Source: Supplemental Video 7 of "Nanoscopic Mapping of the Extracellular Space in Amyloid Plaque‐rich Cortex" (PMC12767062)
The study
The authors use shadow imaging and single-particle tracking to examine the extracellular space, the narrow gaps between brain cells, in the cortex of APP/PS1 mice (a model of Alzheimer's disease with amyloid plaques) and of age-matched wild-type mice.

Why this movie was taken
It is the wild-type example for the quantum dot recordings; a companion movie shows an APP/PS1 plaque region. A living acute cortical slice was incubated for 40 min with quantum dots (Qdot 655, hydrodynamic diameter about 34 nm, PEG-coated and carrying antibody fragments), rinsed, and kept at 35 °C in oxygenated artificial cerebrospinal fluid. Red is quantum dot emission; cells are not labelled. Single panel, spinning-disk confocal, 60x objective, about 20 µm deep in the slice. The methods give 28 frames per second for 1 min for such recordings; there is no clock in the frames, and the playback rate is not stated. Scale bar 20 µm.

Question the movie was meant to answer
How do individual quantum dots behave over time in wild-type cortical tissue, and does this vary between particles or places?

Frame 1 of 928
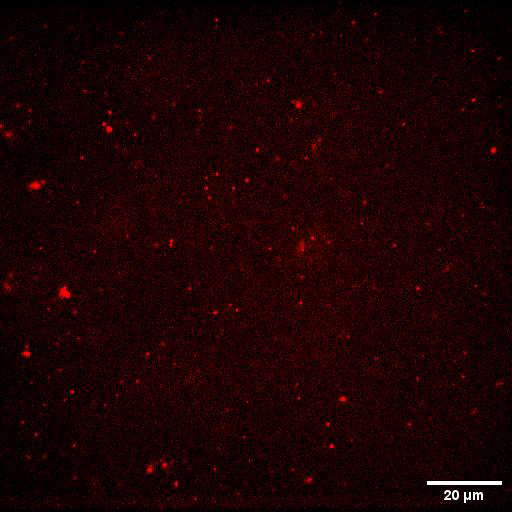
Living wild-type cortex is a dense packing of neuronal, glial and vascular processes. Between their membranes runs the extracellular space, a continuous network of fluid-filled gaps holding a matrix of hyaluronan and proteoglycans. In other work this space takes up roughly a fifth of brain volume, with gaps mostly tens of nanometres wide, and it carries ions, transmitters and waste such as soluble amyloid-β by diffusion. A PEG-coated quantum dot of about 34 nm is therefore close to the size of its channel. Its path should report local width, dead ends, matrix drag and sticking, with PEG limiting adhesion but not excluding it.

After incubation and rinsing, scores of quantum dots remain scattered through this plane as separate puncta, so probes are present at many sites. Each punctum is blurred by optics to far more than its true size, so it marks a position and not a gap width. Most are small and dim, probably single dots or very few. A handful are much brighter and broader, probably clusters, dots trapped together or dots taken up by cells, perhaps microglia. The unlabelled cells cannot be outlined, so no dot can be assigned to a cell type or compartment. One frame also cannot separate mobile from immobile dots; that needs the following frames.

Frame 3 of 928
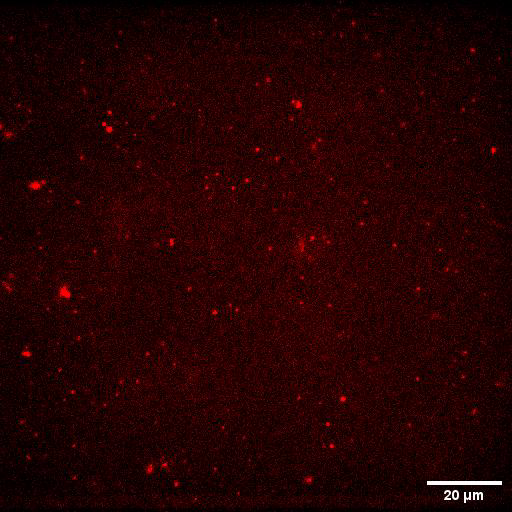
Most quantum dots are held close to one spot over this short interval. The bright clusters and many single dim puncta reappear within a few tenths of a micrometre of their earlier positions. If these are consecutive recorded frames, about 0.07 s has passed, and a 34 nm particle free in warm water would typically wander about 2 µm. These dots are therefore probably hemmed in by membranes, slowed by matrix, stuck to a surface or already inside cells; two time points cannot say which. Freely moving dots are also easily missed, because they blur or leave the focal plane.

The dim dots differ from one another. In one small group near the middle of the field, one dot nearly fades out while a close neighbour brightens, and the others keep their places. Elsewhere, a few faint puncta appear or vanish. Quantum dot blinking or movement in depth could each explain this, so it is not yet evidence of travel through the extracellular space.

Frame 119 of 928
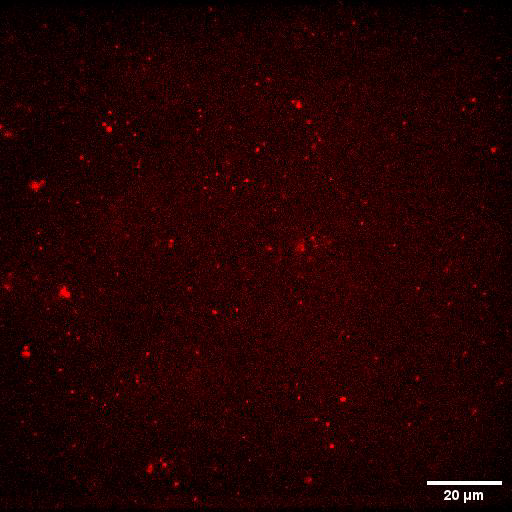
The tissue holds many of these quantum dots at fixed sites for far longer than simple slowing would explain. The bright clusters and most of the mid-field dot group stay within a few tenths of a micrometre. If the frames are consecutive, about 4 s has passed, when a free 34 nm particle would typically wander well over 10 µm. Dots adhering to membrane or matrix, lodged in tight pockets, or taken up by cells could all behave this way. The brightest, unchanging clusters might also include lipofuscin autofluorescence.

Within the mid-field group, individual dots fade and return at the same site. Another dot, just below a bright cluster in the upper half of the field, flashes on, dims and reappears in place. This favours blinking over in-plane travel.

One dot behaves differently: in a close pair left of the centre, the lower dot slips from about 0.8 µm to about 2 µm from its steady partner and partly back, through intermediate separations. It is probably loose within a small pocket or on a tether. A distinct dot near the upper edge is lost within the first second, by diffusion out of focus or a long dark state.

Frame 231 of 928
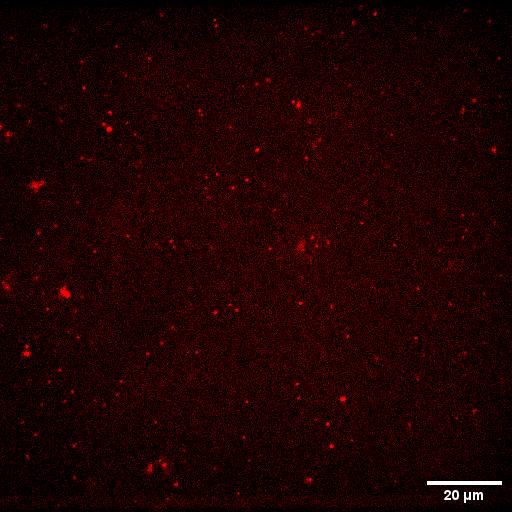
Cortical tissue continues to hold most of the persistent quantum dots near fixed sites. If frames are consecutive, another 4 s has passed. Quantum dots of this size in living rat cortex diffused roughly a hundredfold slower than in water; even at that rate, a dot would typically wander 1–2 µm. The bright clusters and many single dots stay much closer than this, so local trapping, adhesion or uptake probably adds to ordinary crowding. Their shared steadiness also argues against tissue swelling or drift.

A few dots do seem mobile. About 15 µm below the large left-hand cluster, a faint, smeared signal changes place by several micrometres over about 2 s; it is seen only intermittently, so one wandering dot is likely but not certain. The lower dot of the pair left of the centre now spends most of its time near 2 µm from its partner, with brief returns.

Blinking remains common: between two steady mid-field neighbours, a third dot repeatedly disappears and returns in place. A pair near the upper edge brightens and then persists at sites already lit earlier, so recovery from dark states is likelier than arrival by diffusion.

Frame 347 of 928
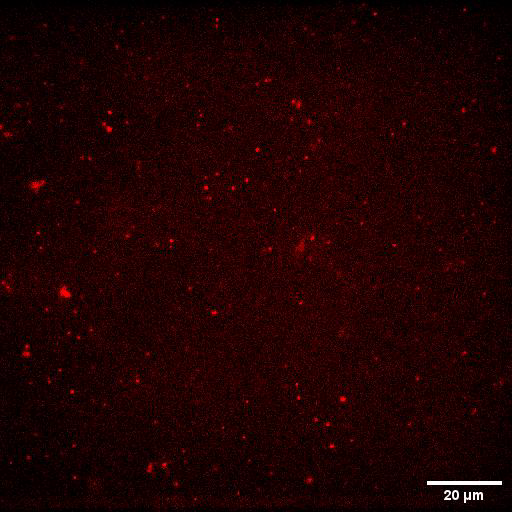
Cortical tissue now lets one quantum dot wander over micrometres. About 10 µm below and to the right of the trio just below the centre, a dim dot comes into view and shifts by up to a micrometre or so between nearby frames, roaming a zone about 4 µm across. It covers nearly 4 µm in one stretch of about 0.6 s, if frames are consecutive, whereas a hundredfold slowing would allow well under 1 µm. Its many intermediate positions rule out blinking between two sites, and its fading probably reflects movement in depth. Locally, then, some extracellular space is open enough for fast diffusion, or the dot moves inside a cell.

The lower dot of the pair left of the centre also keeps moving, between about 0.8 and 2 µm from its steady partner, as a dot confined to a small pocket or on a loose tether would.

Most other dots stay put. The trio's left dot vanishes while a partner is lit, then returns to its old site, which is blinking. The bright clusters hold position about 12 s into the recording, so tissue drift cannot explain either moving dot.

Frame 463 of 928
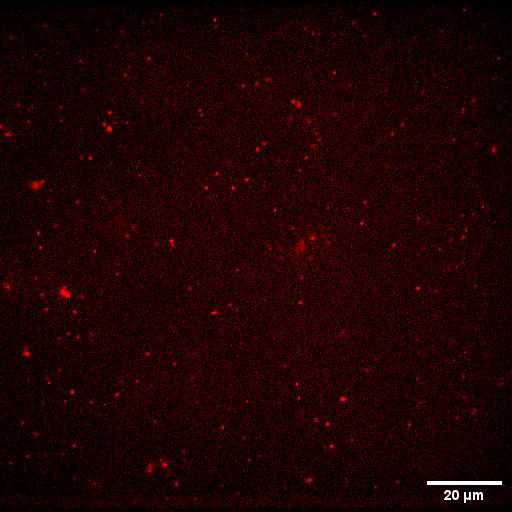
The cortex still carries its wandering quantum dot to the lower right of the trio, about 16 s into the recording if frames are consecutive. The dot flickers in and out, probably moving through the focal depth, and mostly stays within a zone about 5 µm wide. Towards the end it shifts about 5 µm, to the side nearer the trio, in less than 2 s. That is far faster than hundredfold-slowed diffusion, yet for most of the interval the dot remains local, as in a roomy but bounded part of the extracellular space.

The pair left of the centre shows a smaller confined motion. Its lower dot again ranges between about 0.9 and 2 µm from its steady neighbour, a range that has not grown, and then closes to about 1.1 µm. This range far exceeds a typical gap width, so the dot would have to slide along a gap between processes, or be inside a cell. Its intermediate positions argue against blinking between two sites.

Elsewhere, immobility dominates, with dots flickering at their own sites. Mobility therefore differs between dots only tens of micrometres apart.

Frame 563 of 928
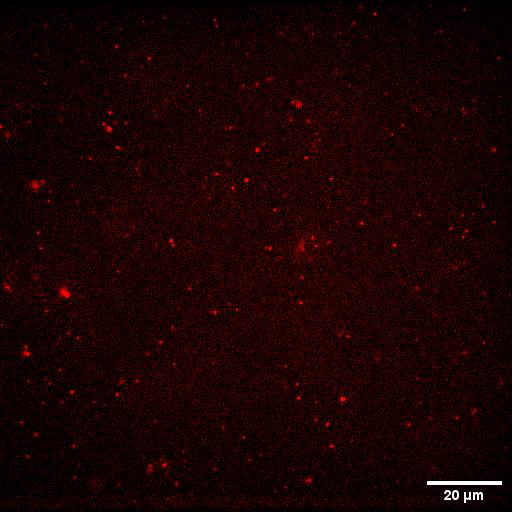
The wandering quantum dot now escapes its earlier zone. From the lower right of the trio it moves about 12 µm in about 3 s, if frames are consecutive, towards a faint diffuse patch below the trio. It flickers but reappears at successive points along this route, so one dot travelling is much likelier than several dots blinking. Having roamed a few micrometres for several seconds first, it was probably in an open pocket with an exit into a connecting gap; a cell interior or vessel lumen cannot be excluded.

The pair left of the centre does the opposite. Its lower dot stops ranging and stays 1.0–1.2 µm from its partner for the whole interval, with about a fifth of its earlier scatter. It has probably stuck to membrane or matrix, or lodged in a tighter spot.

The other lasting dots stay almost in place through these 3.6 s, and apparent hops are separate dots blinking. In the mid-field group, for example, a dot relights at a site where it was seen before. The same tissue therefore releases one particle while immobilising another.

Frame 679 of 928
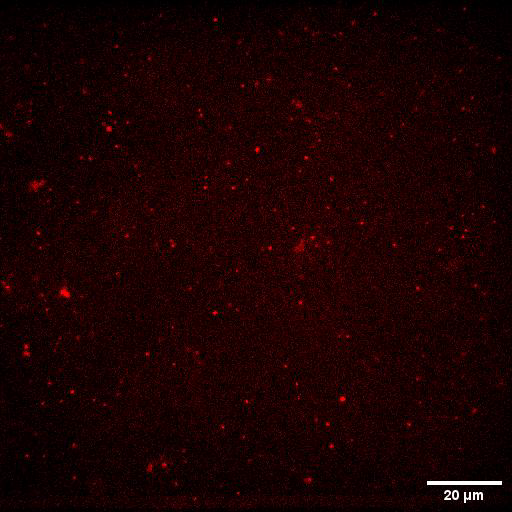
Wild-type cortex now shows a bright, moving quantum dot over the diffuse patch below the trio, where the travelling dot was heading. It lights up intermittently and changes place by 1–2 µm between nearby frames, within a region about 4 µm across. It is probably the same dot, brighter because it is closer to focus, although a second dot in the same place would look alike. A wide or loosely filled compartment, perhaps a gap around a process or vessel or part of a cell, could let a particle move freely but locally.

Most other traceable dots stay put about 24 s into the recording, when even hundredfold slowing would allow about 4 µm of travel. The lower dot of the pair left of the centre remains fixed about 1.1 µm from its partner.

In the mid-field group, a dot nearly goes dark at the end just as another about 11 µm to its left recovers. This is not a hop, because both were lit at their own sites earlier. The trio's left dot also vanishes and returns in place, as a blinking emitter held at one site would.

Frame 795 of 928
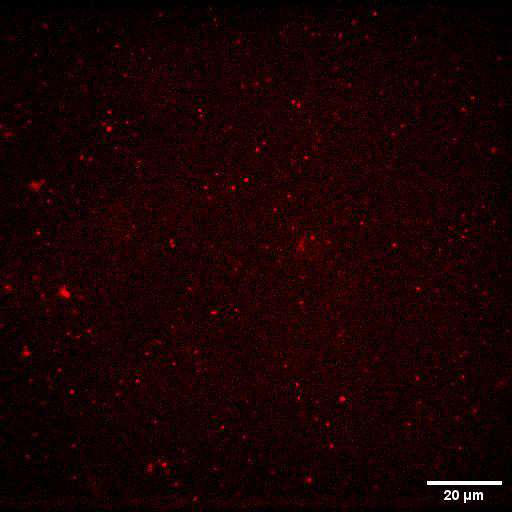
Wild-type cortex keeps at least two mobile quantum dots in view by about 28 s, if frames are consecutive, each restricted to a small territory. Over the patch below the trio, a bright dot reappears and moves 3–4 µm in about 0.4 s, then is lost from focus. Another appears about 12 µm above the diffuse central patch, to the right of the mid-field group; over several brief appearances it takes up many positions within about 4–5 µm while a steady dot beside it stays put. Reappearance in the same territories suggests that these dots are confined but not attached, leaving and re-entering the focal plane.

The other traceable dots stay at their sites, including the pair left of the centre, still about 1.1 µm apart. Blinking explains much of the remaining turnover: the rightmost dot of the mid-field group brightens, dims and brightens again in place.

The trio's left dot sometimes looks stretched sideways by about half a micrometre. It may be jiggling in a small pocket, or a second emitter beside it may be switching on.

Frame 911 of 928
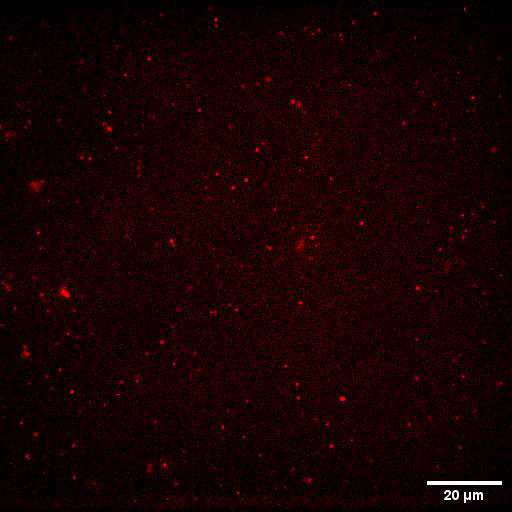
Wild-type cortex continues to confine its moving quantum dots rather than letting them roam. Over the patch below the trio, the bright dot is visible for about 0.7 s and moves back and forth within about 3 µm, with steps of up to about 1.4 µm between nearby frames; brief appearances before and after widen its range to about 5 µm. The dot above the diffuse central patch also shifts about within its earlier territory. Confined diffusion fits both better than transport in one direction.

The bright clusters and steadiest single dots have not shifted about 32 s into the recording, if frames are consecutive, and the pair left of the centre stays about 1.1 µm apart, so retention remains the commonest state.

The trio's left dot dims and at the end resolves into two faint puncta about 1 µm apart. This favours a second emitter over one dot jiggling in a pocket, although rapid switching between two spots within an exposure cannot be excluded. Left of the diffuse central patch, a faint dot brightens early at a site it held before, as expected when an emitter leaves a dim state.

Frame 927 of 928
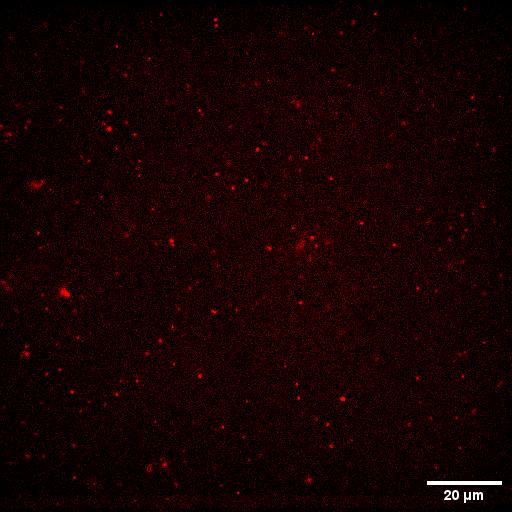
The bright quantum dot over the patch below the trio becomes visible once more and moves about 4.3 µm in about 0.4 s, if frames are consecutive. It zigzags mainly in one direction through intermediate positions while its neighbours stay put, so neither separate blinking dots nor tissue shift explains it. Its steps average about 1.1 µm per 0.07 s, roughly half those of a 34 nm particle in water, corresponding to a diffusion coefficient about a quarter of the free value; with only five steps this is a rough figure.

The whole run lies within the territory where a bright dot was seen moving before, in several directions. Diffusion inside a bounded, relatively open space therefore explains it without directed flow or a straight channel. That space could be a wider extracellular gap beside a process or vessel, but the cells are unlabelled and the interior of a cell or vessel remains possible.

Elsewhere retention and blinking continue: a dot below the diffuse central patch vanishes and returns in place. Mobility thus differs strongly between particles.

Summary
In living cortex, membranes and matrix bound a network of fluid gaps, typically about 40 nm wide but with local expansions (PMC10410222). A 34 nm quantum dot nearly fills the narrow parts, so its path reflects confinement, adhesion and open passage. At 28 frames per second, this clip covers about 33 s; it would be longer if frames were dropped.

Throughout, the tissue held most traceable dots within a few tenths of a micrometre, without measurable drift, and single dots blinked in place. A minority moved. In a pair left of centre, the lower dot ranged about 0.8–2 µm from its partner from the start, then settled near 1.1 µm at about 16.5 s and stayed. A dot to the lower right of the trio roamed about 4–5 µm from about 9 s, then travelled about 12 µm between about 17 and 20 s towards a faint diffuse patch. From about 21 s to the end, a bright dot, probably the same one, moved repeatedly within about 5–7 µm over that patch; the final 4.3 µm run belongs to this motion. Another dot, above the diffuse central patch, moved within about 4–5 µm late in the movie. Retained dots may be trapped, adherent or taken up by cells; without cell labels, the movie cannot separate these possibilities.

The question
Largely yes for particles, less so for places. Most dots are retained and many blink (frames 1–927). One is confined and then immobilised (frames 1–463, fixed afterwards). One roams locally and then moves on (frames 257–559). At least two territories contain fast but bounded motion (frames 603–927 and about 715–879). Fixed and mobile dots lie within micrometres to tens of micrometres of each other, and the same dot can change state within seconds, so local surroundings or binding probably matter. Repeated motion in the same territories hints at a difference between places, but a few dots cannot establish it. Fast or out-of-focus dots are probably missed, so the mobile fraction remains unknown. This movie alone cannot show how wild-type tissue differs from plaque tissue.

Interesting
1. A bright dot moved repeatedly over one patch, with final steps implying diffusion about a quarter as fast as in water. An extracellular expansion, a perivascular space, or a cell or vessel interior might hold it. Confidence: high for movement, moderate for confinement, low for cause. Three-dimensional tracking with labelled vessels and extracellular shadow imaging would test this.

2. One dot stopped ranging over 1–2 µm and became fixed within about half a second, whereas another left its zone and travelled about 12 µm. Binding to matrix or membrane, or entry into a tighter space, could immobilise the first. Confidence: high for the change of state, low for mechanism. In hippocampal slice cultures, hyaluronidase tripled the area explored by similar dots, and blocking endocytosis had no effect (PMC10242443); repeating both here would separate matrix holding from uptake.

3. Several bright signals faded smoothly; the one near the right edge lost more than half its brightness, while many single dots kept their lit brightness and positions. This resembles bleaching more than a shift in depth, and lipofuscin, which can be photobleached (PMC10624656), is one candidate. The large left-hand cluster saturates the display, so its steadiness is uncertain. Confidence: high for dimming, low for cause. Dot-free slices, emission spectra and microglial labels would separate autofluorescence from dots in cells.

